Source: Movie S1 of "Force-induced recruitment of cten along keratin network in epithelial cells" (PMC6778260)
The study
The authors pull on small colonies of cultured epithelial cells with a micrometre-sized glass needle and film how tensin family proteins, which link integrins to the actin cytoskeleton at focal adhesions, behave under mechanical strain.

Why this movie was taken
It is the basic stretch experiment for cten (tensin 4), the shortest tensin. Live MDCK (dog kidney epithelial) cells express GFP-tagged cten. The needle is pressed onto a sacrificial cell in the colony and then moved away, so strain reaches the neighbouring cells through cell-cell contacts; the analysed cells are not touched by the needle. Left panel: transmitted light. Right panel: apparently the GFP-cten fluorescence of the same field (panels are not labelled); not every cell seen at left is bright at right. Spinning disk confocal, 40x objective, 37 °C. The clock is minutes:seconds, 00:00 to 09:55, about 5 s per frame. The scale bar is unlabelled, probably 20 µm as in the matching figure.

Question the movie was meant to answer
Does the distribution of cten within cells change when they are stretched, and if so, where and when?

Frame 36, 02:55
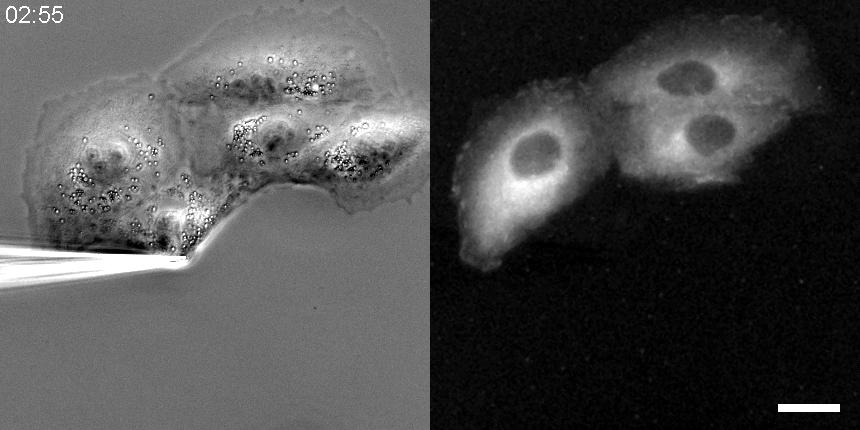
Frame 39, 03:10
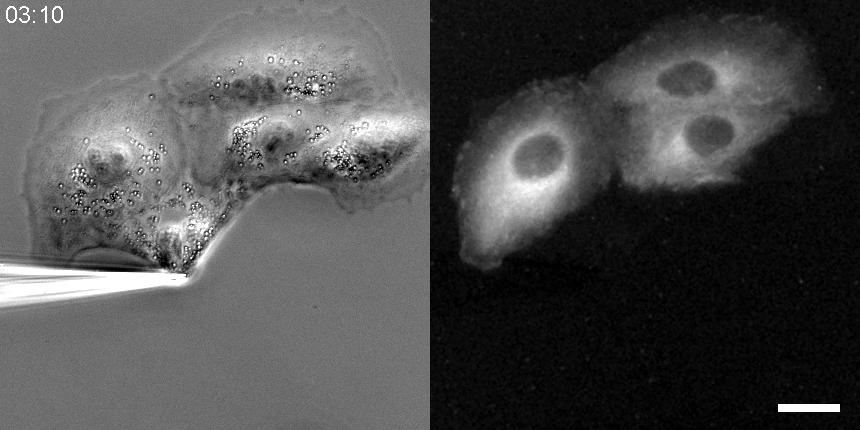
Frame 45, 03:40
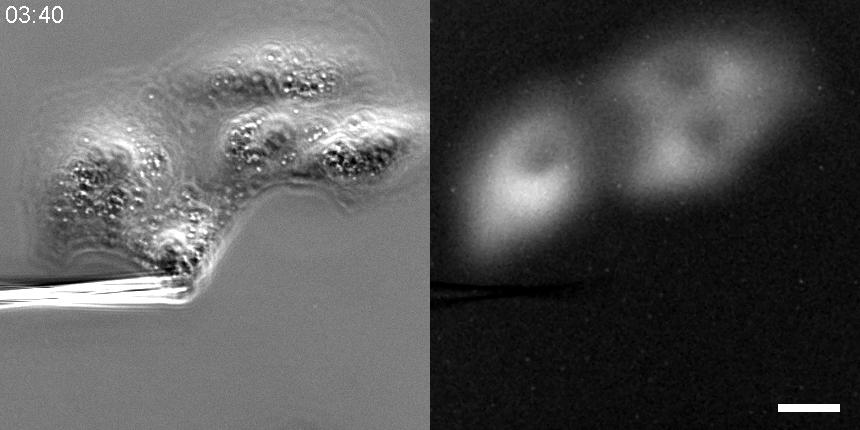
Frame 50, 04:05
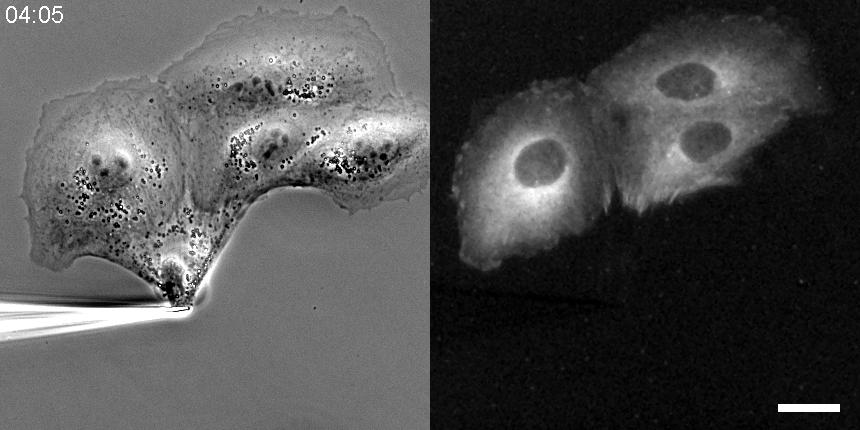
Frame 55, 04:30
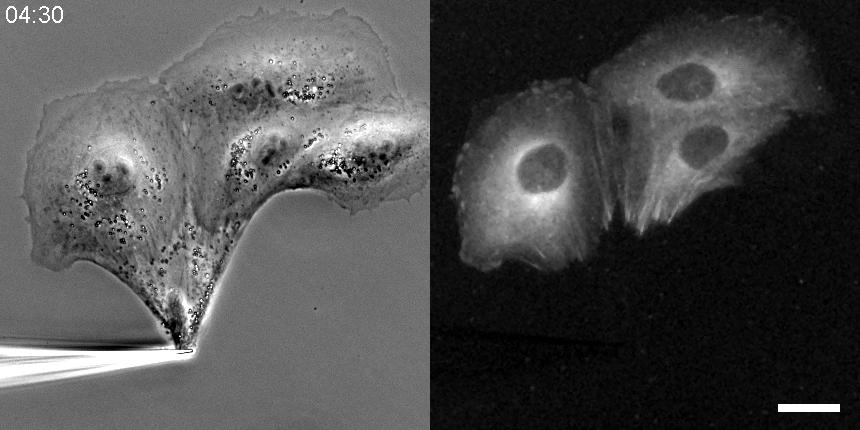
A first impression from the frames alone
The neighbour whose edge was displaced more forms cten fibres later. Seen: up to about 03:10 the end cell's pulled edge moves farther than the nearer paired cell's, and its nucleus follows more. Yet streaks lengthen into lines first in the nearer paired cell (04:05-04:30), while the end cell's own margin shows several clear streaks only from about 04:45. Edge displacement therefore does not predict recruitment. Inference: the end cell starts elongated obliquely to the pull and may first use slack by widening, so its filaments tighten later. Local fibre tension, not whole-cell stretch, may be the trigger. Different starting filament networks or expression levels could also explain the order, and cytosolic glow in the brighter end cell could hide early lines.

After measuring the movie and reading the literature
One cell's lower edge lit up later
In one pulled group of cells, fibres carrying the protein cten appeared at the lower edge of one cell typically 40 seconds later than in its neighbour, but that cell's side next to the neighbour lit up sooner, its edge had not clearly moved further outward, and the cause was not tested.

Two needed tests come first. Fibre tension or slack could not be measured: this movie has no keratin channel. And the available strain tests did not settle the cause: finer wedges show no correlation between extension and onset, and granules show similar gradients in both cells. The pattern also failed to repeat in 2 of 2 testable movies.

What is seen comes from one colony and one pair of cells. A needle drags a dark sacrificial cell, loading two bright neighbours. Cten lines are already present in the paired cell's margin at frame 47, but the end cell's lower margin gains them at about frames 54-55 and then overtakes it. The order holds in 20 of 20 analysis settings with a defined onset, median lag 40 s, range 5-45 s. Injected lines of the paired cell's amplitude are recovered in the bright margin at all four post-refocus frames tested, although lines of equal relative contrast are recovered poorly. Focus is lost just before frame 47, so the earlier onset is not dated.

The lag is not that of the whole end cell. Its flank beside the shared contact precedes its own lower margin in 19 of 19 settings, median 25 s. The flank matches the paired cell's frame in only 7 of 19 and trails it in 10. Flank ownership is likely from continuous GFP and the visible boundary, but there is no membrane marker.

The displacement contrast mostly disappears when properly measured. Down image columns the end edge moves 54 px against 11-30 px by 03:10; as outward distance, 32.8 against 31.1 px. The oblique edge widens sideways, and the end cell's length along the pull hardly changes until about frame 56. Displacement was being compared with stretch.

Uneven geometry of loading is my preferred cause, about 45%. Broad rays to the needle partly support it, but they assume a fixed far end, and that end moves 5-12 px by frame 42; corrected, the weakest paired ray falls below all the end-margin rays. Keratin slack, orientation or anchoring remains possible, about 30%, and untested.

In sm07 the more displaced cell lights first; in sm03 both light together, by eye.

The paper plots the spread of stretch at first appearance (Fig. 1C) and shows this colony only before and after (Fig. 1A); Fig. 2 concerns release. It does not order neighbours. Slack and orientation effects on stretched keratin (PMC2390850) and anisotropic filament stress (PMC6290003) are published. What is left is an onset order in one pair: a new case of a known kind, of low interest.

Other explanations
(1) Slack, orientation or anchoring of keratin differs at the end margin: about 30%. For: 19-53% ray extension there at frame 55; wedge mismatch; known slack and orientation effects (PMC2390850). Against or missing: no keratin channel here and no movie that pulls along versus across the cell axis. (2) Focus, thickness or detection: about 15%. For: earliest lines coincide with the refocus; equal relative-contrast lines are poorly recovered; the lag shrinks to 1-2 frames in some strict settings. Against: same-amplitude lines recovered at 4 of 4 tested post-refocus frames. (3) Cytosolic glow alone: about 3%; in sm07 the brighter cell is first. (4) Chance or intrinsic difference in one pair: the rest, not excluded.

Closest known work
PMC6778260 (source, opened): same fibres and movie, spread of onset stretch, fibres ending at sacrificial contacts; no order between neighbours or regions. PMC2390850 (passages opened) is nearest to the inference: in stretched keratinocytes the strain at which bundles become wavy is attributed to initial slack and orientation, and filament strain lags cell strain; no cten, no live onset. PMC6290003 (passages opened): desmoplakin loading depends on magnitude and orientation, and stress through intermediate filaments can be highly anisotropic within single cells. PMC13558057 (passages opened): keratin bundling starts in scattered cells and spreads; no cten. PMC3749209 (abstract only): LIM proteins at local strain on actin fibres. Left as new: only the onset order of cten lines between regions of one pair.

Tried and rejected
Exact synchrony of flank and paired cell: narrowed, 7 of 19 settings. A minimum 40 s lag within the end cell: withdrawn, median 25 s, range 5-60 s. Paired cell lengthened 22%: withdrawn, its top moves too. Edge moves clearly farther: not supported as outward distance. Glow hides lines: rejected only for lines of equal absolute amplitude. Local extension as sole predictor: broad rays partly agree, wedges and granules do not; wedge onsets are noisy, a few paired wedges fire before lines are visible and several end wedges cluster at the frame-66 focus change. Ridge onset in sm03 and sm07 missed visible lines, discarded. End-nucleus segmentation shrinks as background falls.

